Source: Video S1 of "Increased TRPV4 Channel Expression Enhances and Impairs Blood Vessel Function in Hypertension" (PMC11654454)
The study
The authors compare small mesenteric arteries from 6-month-old male normotensive Wistar-Kyoto (WKY) rats and spontaneously hypertensive rats (SHR). They examine how the calcium-permeable channel TRPV4 in endothelial cells affects calcium signalling and vessel diameter.

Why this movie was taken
It shows calcium imaging of the endothelium with the TRPV4 activator GSK1016790A (GSK, 30 nM), in WKY (left panel) and SHR (right panel). Arteries were opened and mounted flat (en face), and endothelial cells were preferentially loaded with the calcium indicator Cal-520/AM. Images are greyscale wide-field epifluorescence; brighter means higher intracellular calcium. The recording lasts about 10 min; the clock at the top right of each panel (mm:ss) runs from 00:00 to 09:56, so distinct frames are about 2 s apart. The moment GSK is added is not stated. No scale bar is visible in the frames supplied.

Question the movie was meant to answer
How does calcium in individual endothelial cells change over time when TRPV4 is activated, and does the pattern differ between the two strains?

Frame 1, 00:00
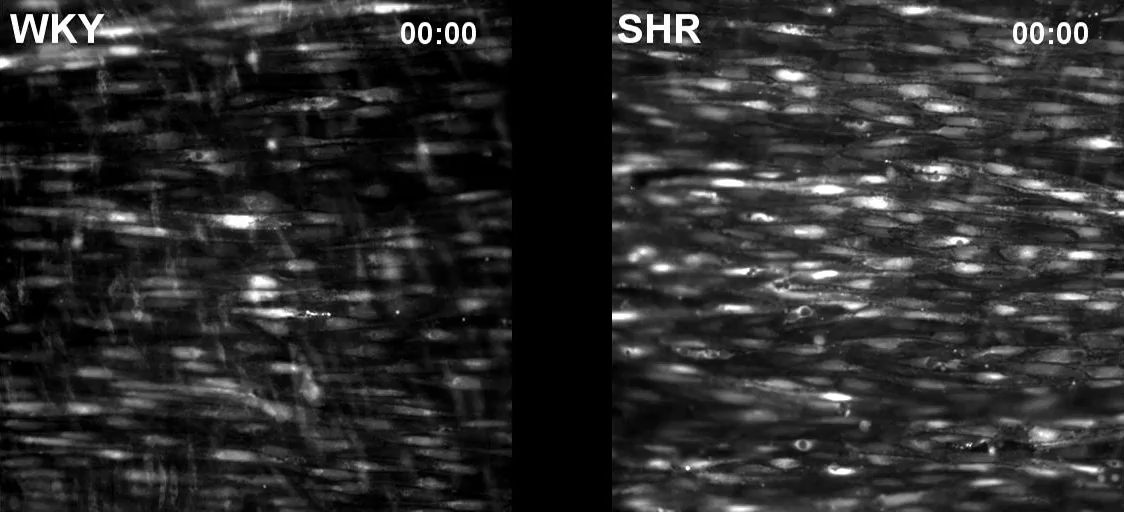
The endothelium is the single-cell lining of these small mesenteric arteries, here opened flat so that its thin cells lie side by side, elongated along the vessel axis as flow normally aligns them. Beneath it, smooth muscle wraps around the vessel; the faint strands crossing the endothelial cells in the WKY artery are probably muscle cells that took up some dye. In other work, TRPV4 opening lets calcium enter endothelial cells, and release from the endoplasmic reticulum through IP3 receptors can amplify that entry. The rise activates SK and IK potassium channels and nitric oxide synthase, which relax the muscle. GSK opens TRPV4 directly, so the experiment asks which cells respond, how strongly and in what rhythm, in each strain.

At the start, both sheets appear to be at or near rest, although one frame cannot show whether any cell is already signalling. Cal-520 signal varies between neighbours and is strongest in the oval centre of many cells, where the nucleus makes the cell thickest. A few SHR cells contain dark round inclusions, possibly vacuoles. The SHR sheet looks brighter and its cell edges clearer, but with a single-wavelength dye, loading and focus could explain this, so it does not establish higher resting calcium. Each cell's change from its own baseline will be the useful measure.

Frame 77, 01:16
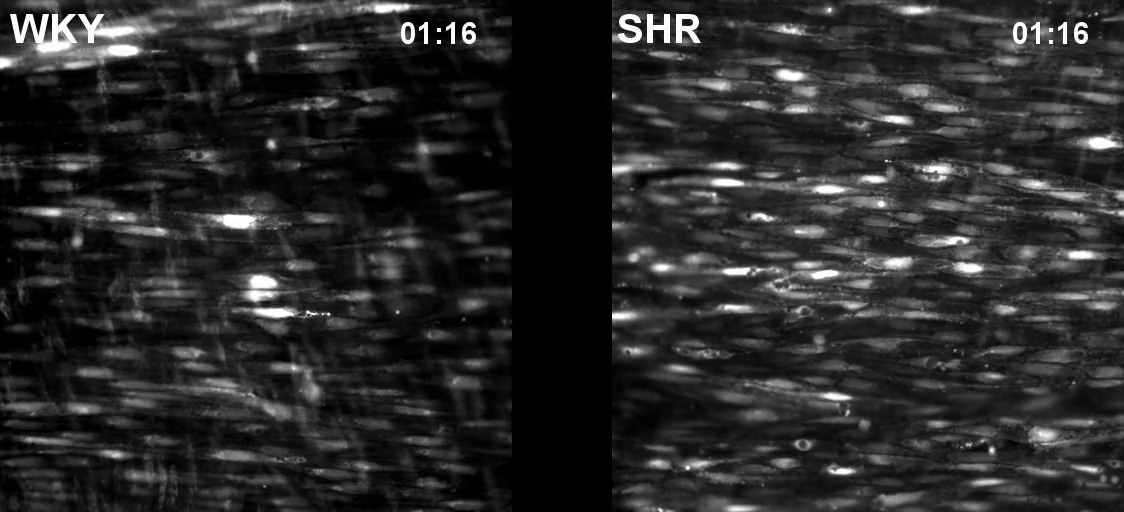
Individual endothelial cells in both arteries are firing separate calcium transients, while most of each sheet stays near its starting level. In WKY, a cell near the left edge brightens by 00:38, stays high for tens of seconds and has largely faded by 01:16, while a cell further down fires three times, near 00:47, 01:05 and 01:17. One cell by the upper edge and one of the central pair are also high at 01:16. In SHR, different cells flare, including one at the lower left around 00:25 and one at the bottom edge around 00:51, each down again about 13 s later.

Neighbours do not visibly follow, so each cell seems to set its own timing. This is probably basal activity, with IP3 receptors releasing stored calcium and pumps clearing it; early TRPV4 entry in sensitive cells is possible, since GSK timing is unknown. The SHR sheet also dims by about a tenth over the first 45 s, in dim and bright areas alike. That even fall could be recovery from handling, dye bleaching or settling focus; only a minority of cells fall enough to suggest that they were already signalling at 00:00.

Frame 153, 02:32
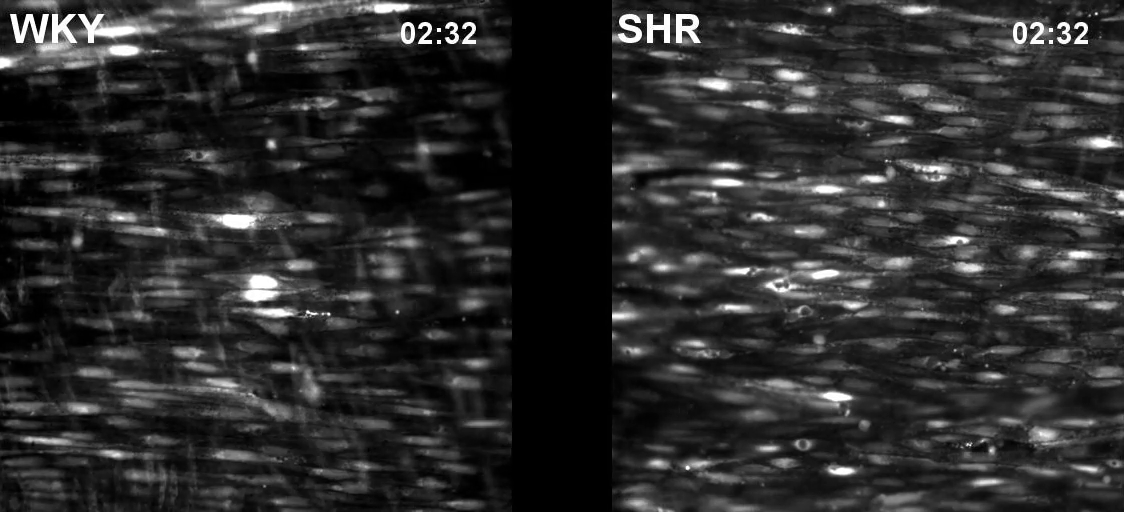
The WKY endothelium switches into repeated calcium spiking at about 01:45, while the SHR sheet still shows only scattered events. From then to 02:15 the whole WKY sheet brightens by about a fifth, and many dim, previously silent cells begin to flash for a few seconds at a time. One in the upper sheet fires at 01:45, 01:53, 02:07, 02:17 and 02:26, and the cell at the end of the mid-sheet band fires at 01:54, 02:08, 02:19 and 02:28. Focus could add to the even rise but not to spikes that differ in timing from cell to cell, so this is probably the first response to GSK. In other work on rat mesenteric endothelium, GSK evokes oscillations about every 20 s that need TRPV4 entry and IP3-receptor release [PMC6692577]. A few WKY cells hold calcium longer: the dimmer cell of the central pair rises by about 01:41 and stays high, although its partner's constant brightness may partly be dye loading.

In SHR, a bottom-edge cell flares at 01:41 and has faded by 01:54, and the cytoplasm around the vacuoles brightens slowly from about 02:10 to 02:32, but the sheet's average does not move.

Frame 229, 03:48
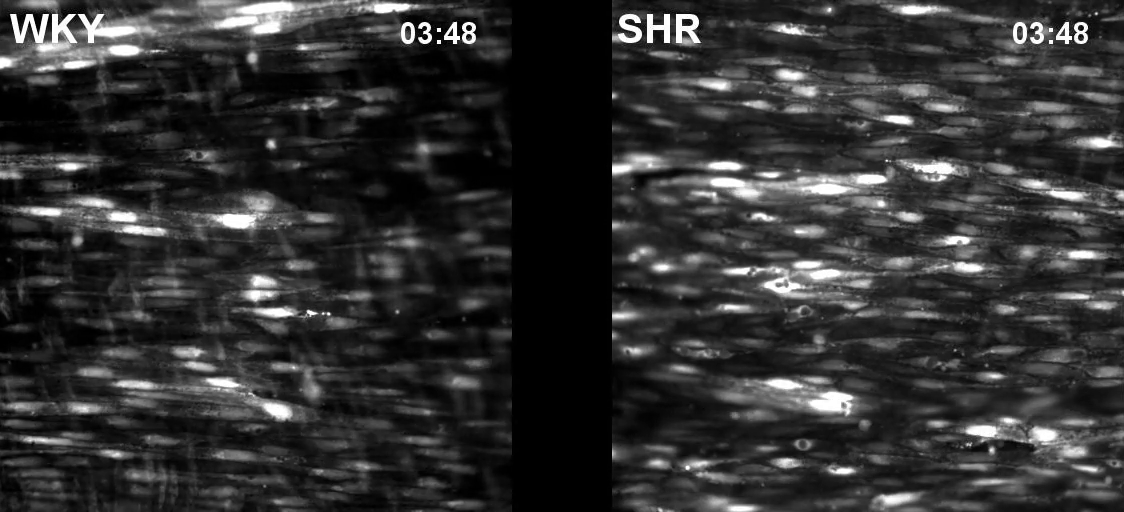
The two arteries now respond to probable TRPV4 opening in different ways: WKY spikes, while SHR begins to climb. About six in ten WKY cells fire at least one brief spike during this interval, and many repeat every 15-20 s, each on its own schedule, so store release and refilling probably drive a rhythm that TRPV4 entry sustains. Some WKY cells go further. One lower mid-sheet cell, which also spiked near 02:10, spikes at 02:45, is back near baseline by 02:57, then climbs again over about 50 s and is still high at 03:48, as expected if slower, continuing entry follows a brief release. Along the mid-sheet band several cells stay raised after 02:57, while others flare separately at 03:10, 03:23 and 03:35.

The SHR average starts to rise at about 02:50, and many cells brighten moderately from about 03:23; small groups around the vacuole-bearing cell and in the lower sheet are high by 03:48. Slight focus changes may add to this, but cannot easily explain such local groups. The WKY central pair has now dimmed, so the brighter partner's earlier signal was probably not just heavy dye loading.

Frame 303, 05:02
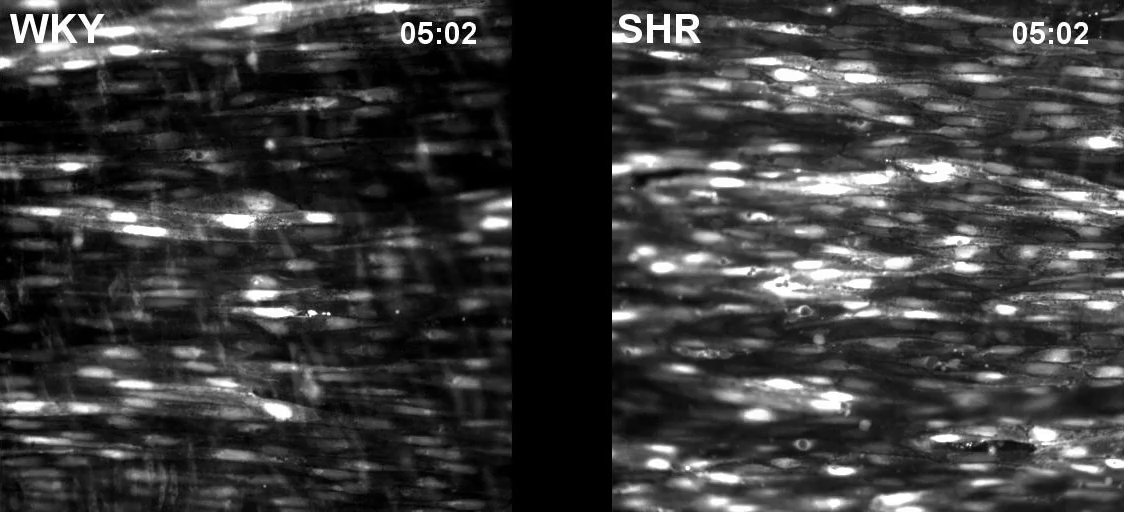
Calcium signalling is spreading through the SHR endothelium cell by cell, and many recruited cells now stay high, the pattern expected if GSK is holding TRPV4 open. Around the vacuole-bearing cell, one neighbour brightens by 04:25 and is still high at 05:02. In the upper sheet, several adjacent cells join between 04:25 and 04:37 and mostly remain raised. Brief events continue alongside: a cell just above the bright mid-sheet band flares at 04:50 and is down by 05:02, so clearance still works there. Wide-field glow from bright cells may exaggerate the rise in their neighbours.

Sustained rises are fewer in WKY. A small group at the right edge rises from about 04:13 and stays high, and the mid-sheet band persists. Most other cells look dim in any one frame, but over half of the sheet is still firing brief spikes that last only a few seconds, so these cells are responding and then recovering rather than ignoring GSK.

Cells probably differ in TRPV4 abundance, in how strongly stores amplify its entry, or in clearance. Clustering of the sustained cells could reflect shared sensitivity or gap-junction coupling; without a visible wave so far, the movie cannot separate them.

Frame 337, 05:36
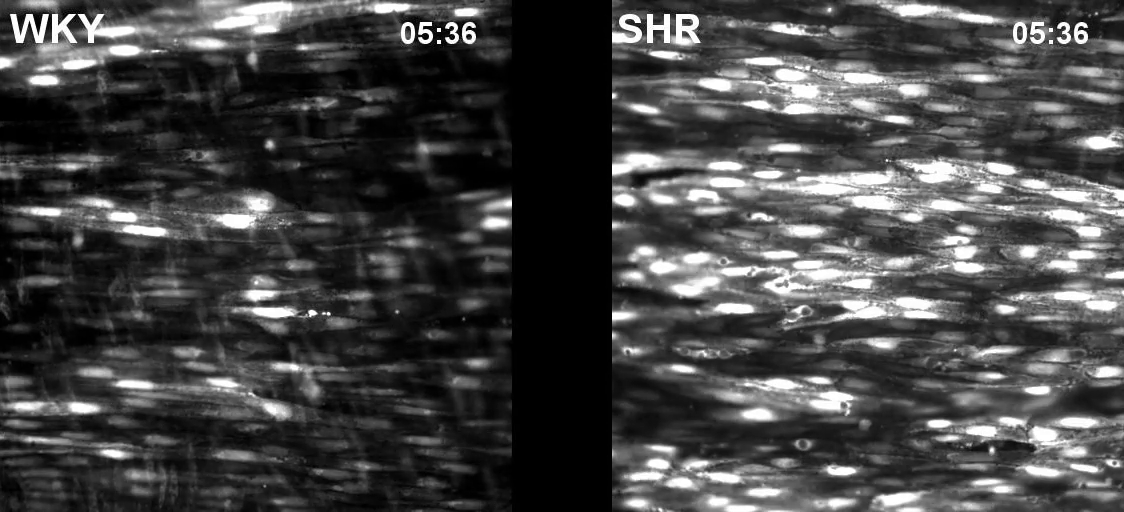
The SHR endothelium is now moving from scattered recruitment toward a widespread calcium rise, as expected if sustained TRPV4 entry is bringing less sensitive cells past threshold. Nearly half of its cells now average at least half above their early level, about twice the share in WKY. The cells still join one at a time: a pair in the upper sheet peaks near 05:19 and then subsides, another cell near the dark gap flares by 05:25, and a group left of the vacuole-bearing cell is high by 05:36. Most earlier responders stay raised, and many are too bright on this display to compare their peaks.

In WKY, few cells are held high, but calcium keeps cycling across the sheet. At the end of the mid-sheet band, one cell is high at 05:02, low by 05:08, high again at 05:25 and low by 05:30; its neighbour peaks at 05:19 and again at about 05:38. Their differing timing argues against tight synchrony. Such repeats probably reflect store release and refilling, fed by TRPV4 entry. The lower mid-sheet cell, high for much of the past two minutes, has now dimmed, so these cells can still clear calcium.

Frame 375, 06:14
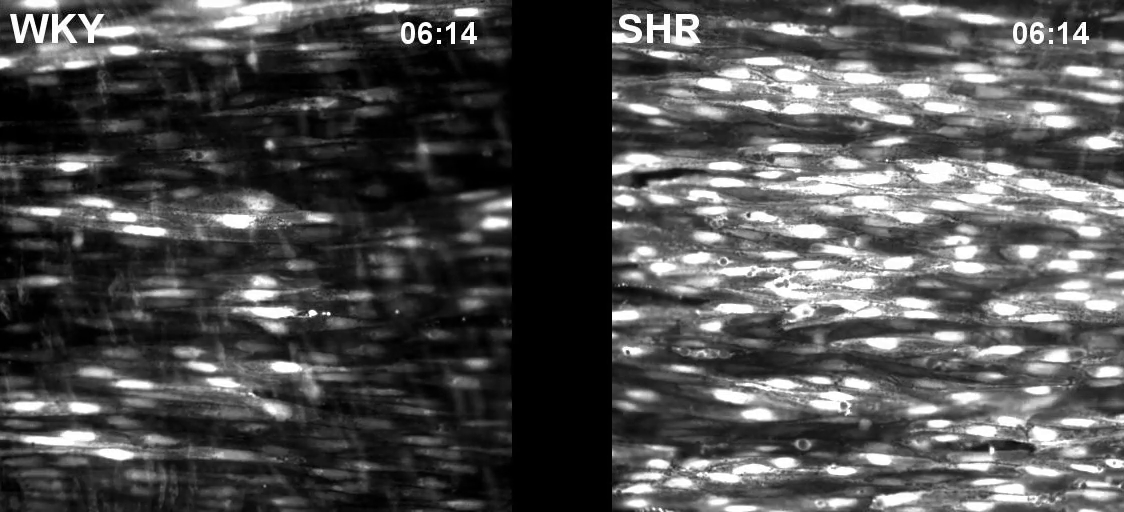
The SHR endothelium is holding calcium high across most of the upper and middle sheet, probably because TRPV4 entry, perhaps reinforced by store release, now outpaces clearance there. More cells in the upper sheet have joined by 05:49 and largely remain raised.

The lower sheet is still in the transient phase. Two cells above the dark gap flare at 05:49 and have largely subsided by 06:01, another is high at 06:01 and down by 06:08, and a third peaks at 06:08. Because these cells recover beside persistently bright ones, their pumps can still catch up, so cells probably differ in the balance of entry and removal. The two near-simultaneous flares could reflect coupling, but the later ones look independent.

WKY also gains sustained cells: a lower mid-sheet cell rises by 05:42 and stays high, a cell at the end of the mid-sheet band is up again by 06:01, and a few at the lower left brighten. Around them, dim cells go on firing brief spikes. About seven in ten SHR cells now average at least half above their early level against about a quarter in WKY, so the clearer contrast is sustained against intermittent signalling; saturation hides peak size.

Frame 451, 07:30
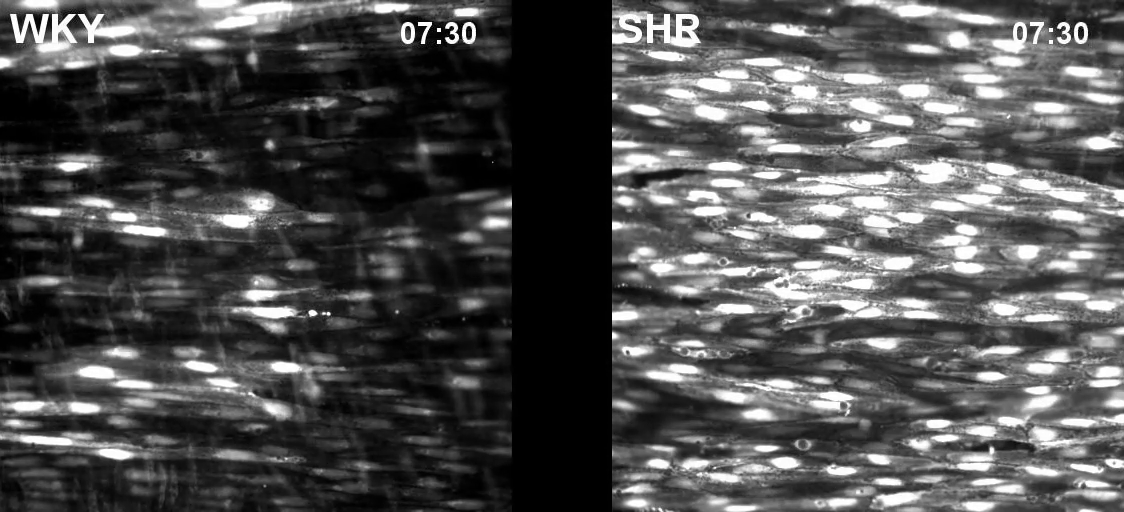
The SHR endothelium reaches its highest average calcium signal, a little over twice its early level, at about 06:58 and then begins to ease, with most recruited cells still high. Probably TRPV4 entry briefly outran and then roughly balanced removal, although saturation hides changes in the brightest cells.

Other SHR cells cycle, and some now fire in sequence. Along one lower row, neighbours start at about 06:27, 06:32, 06:38 and 06:40, each further along the vessel axis. Near the upper edge, a small group starts from 06:53 and the activity passes to its neighbours by 07:00-07:11; one of its cells, up by 07:05, dips and is bright again near 07:28. Such stepwise spread suggests an intercellular wave, as reported after TRPV4 activation in rat mesenteric endothelium [PMC6692577], perhaps carried by calcium or IP3 through gap junctions. Two sites within the mid-sheet band also flare near 06:27 and subside by 06:39, and a cell just above it peaks at 06:52, dips and is high again at about 07:17.

In WKY, the sustained group has widened only slightly, while nearly half of the cells still spike. The cell at the end of the mid-sheet band repeats several times, including near 07:01, and a lower-left cell is strongly bright at 07:30.

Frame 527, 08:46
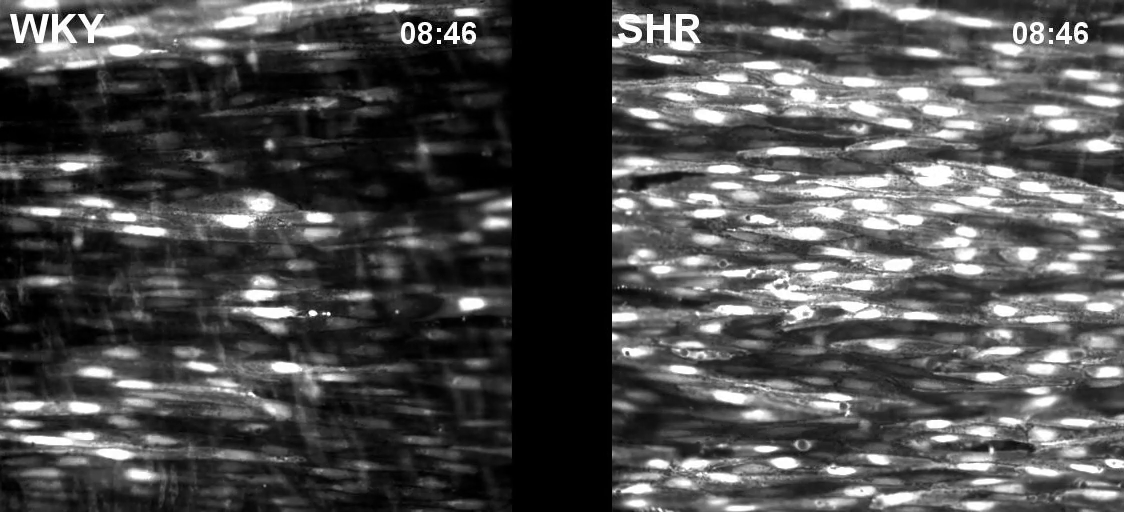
A calcium signal passes from cell to cell through the less saturated lower part of the SHR endothelium. Below the vacuole-bearing cells, a few neighbours start at 07:42-07:45 and others follow over the next 10 s or so, so that many are bright together at 07:55 and mostly down by 08:08. The order follows neighbours: in one row cells start at 07:48, 07:51, 07:53 and 07:56, and in the lower row that fired in sequence near 06:30 the same four cells start in the same order, at 07:53, 07:57, 08:00 and 08:04. A repeated route argues against a single stimulus reaching all cells at once and favours an intercellular wave, perhaps carried through gap junctions, although the movie does not test that. Quick recovery suggests a burst of store release followed by pumping.

Single-cell events continue: a lower cell with a round inclusion flares at 08:08 and fades by 08:21, when a cell just above it flares and then fades by 08:33. The SHR average has slipped below its peak, so the plateau is slowly declining.

In WKY, about a third of cells hold a clear rise and nearly half still spike. A right-hand cell fires at 08:46, the end of the mid-sheet band is bright again, and the strong lower-left cell has dimmed. Most of these cells respond, but in bursts they can clear.

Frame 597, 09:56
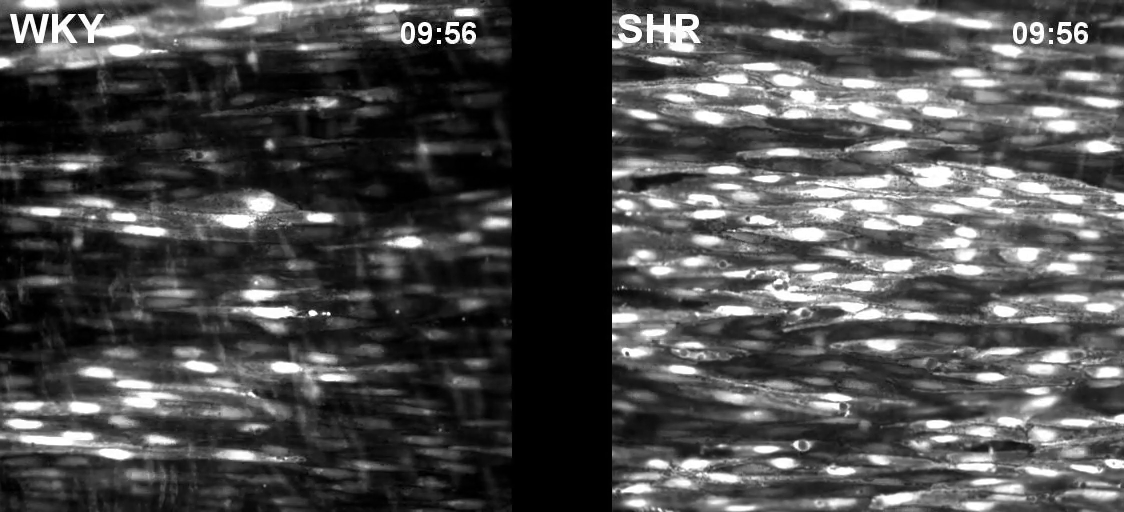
The SHR endothelium ends the recording with most of its recruited cells still raised, but the average signal has eased by about 14% from its peak near 06:58, to about twice its early level. Entry probably no longer quite matches removal in some cells; channel desensitisation or slight bleaching could also contribute. The cytoplasm around the vacuoles, bright at 08:46, has dimmed by 08:58, just as two cells below the mid-sheet band flare; they recover by about 09:16. Near the upper edge, cells start in order from 09:02 through 09:08 and 09:11 to 09:19-09:21, close to the order in which this group fired around 07:00, which again suggests a wave along a preferred path.

WKY shows its own local spread: among the lower-left cells, neighbours start at 09:03, 09:04, 09:05 and 09:06, are high together at 09:09 and are mostly lower by 09:21. Cell-to-cell spread is therefore probably not confined to SHR. A bottom-left cell, bright at 08:46, is down by 08:58 and fires again at 09:44, probably after refilling its stores.

The movie thus shows sustained calcium in most SHR cells and, in most responding WKY cells, repeated brief spikes. It cannot separate more TRPV4 from stronger amplification or slower clearance, and one artery per strain does not establish a strain difference.

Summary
The endothelium converts TRPV4 opening into calcium signals that, in other work, relax the underlying muscle through SK/IK channels and nitric oxide. Stored calcium can amplify the entry, and pumps clear it. Until about 01:45, both arteries showed scattered single-cell events, probably basal. WKY responded first: between 01:45 and 02:15 many silent cells began brief spikes, repeating about every 15-25 s in the more active cells and continuing to the end, while a smaller, clustered group gradually became sustained. SHR stayed flat until about 02:50, then recruited cell by cell into sustained rises that covered most of the upper and middle sheet by 06:14. Its average peaked near 06:58 at a little over twice its early level and eased by about 14% by 09:56. Less saturated SHR cells kept flaring, often neighbour after neighbour along the same route; a short sequence also ran through lower-left WKY cells at 09:03. Recovery in both sheets shows that clearance still worked in many cells.

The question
Largely answered for these two arteries. WKY mainly oscillates: in the last two and a half minutes, about three in ten cells held a rise, while about four in ten more had been spiking repeatedly since 03:48. SHR is mainly sustained: about seven in ten cells held a rise, and its transients lasted longer (roughly 10-14 s against 4-7 s). WKY cells that look dim in single frames are often between spikes. The different starting times may only reflect when GSK arrived. Saturation hides peak size, glow and focus blur neighbours, and unequal loading limits brightness comparisons. With one artery per strain, no vehicle or TRPV4-blocker control and unknown GSK timing, the movie cannot establish a strain difference or its cause.

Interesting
First, WKY sustained responders cluster in bands along the vessel axis, amid cells that only spike. They may be a sensitive subpopulation, or have weaker clearance. I am fairly sure of the clustering, not its cause. Repeat GSK after washout, then stain the same cells for TRPV4.

Second, SHR neighbours fire in sequence along repeated routes: one lower row at 06:27-06:40 and again at 07:53-08:04, and an upper-edge group near 07:00 and 09:02-09:21. After about 06:40, adjacent SHR cells start within 1 s of each other about twice as often as chance predicts. In other work, GSK evokes waves within and between rat mesenteric endothelial cells that need TRPV4 entry and IP3-receptor release [PMC6692577]. Confidence in the sequences is moderate to high, in gap-junction coupling low. Repeat with a gap-junction blocker and with emptied stores.

Third, some SHR cells are dim beside persistently bright neighbours at 09:56, yet more than a third of these flared earlier, so loading failure cannot explain them all. They may have strong clearance or weaker entry. Block the calcium pumps and compare the recovery of dim and bright cells.

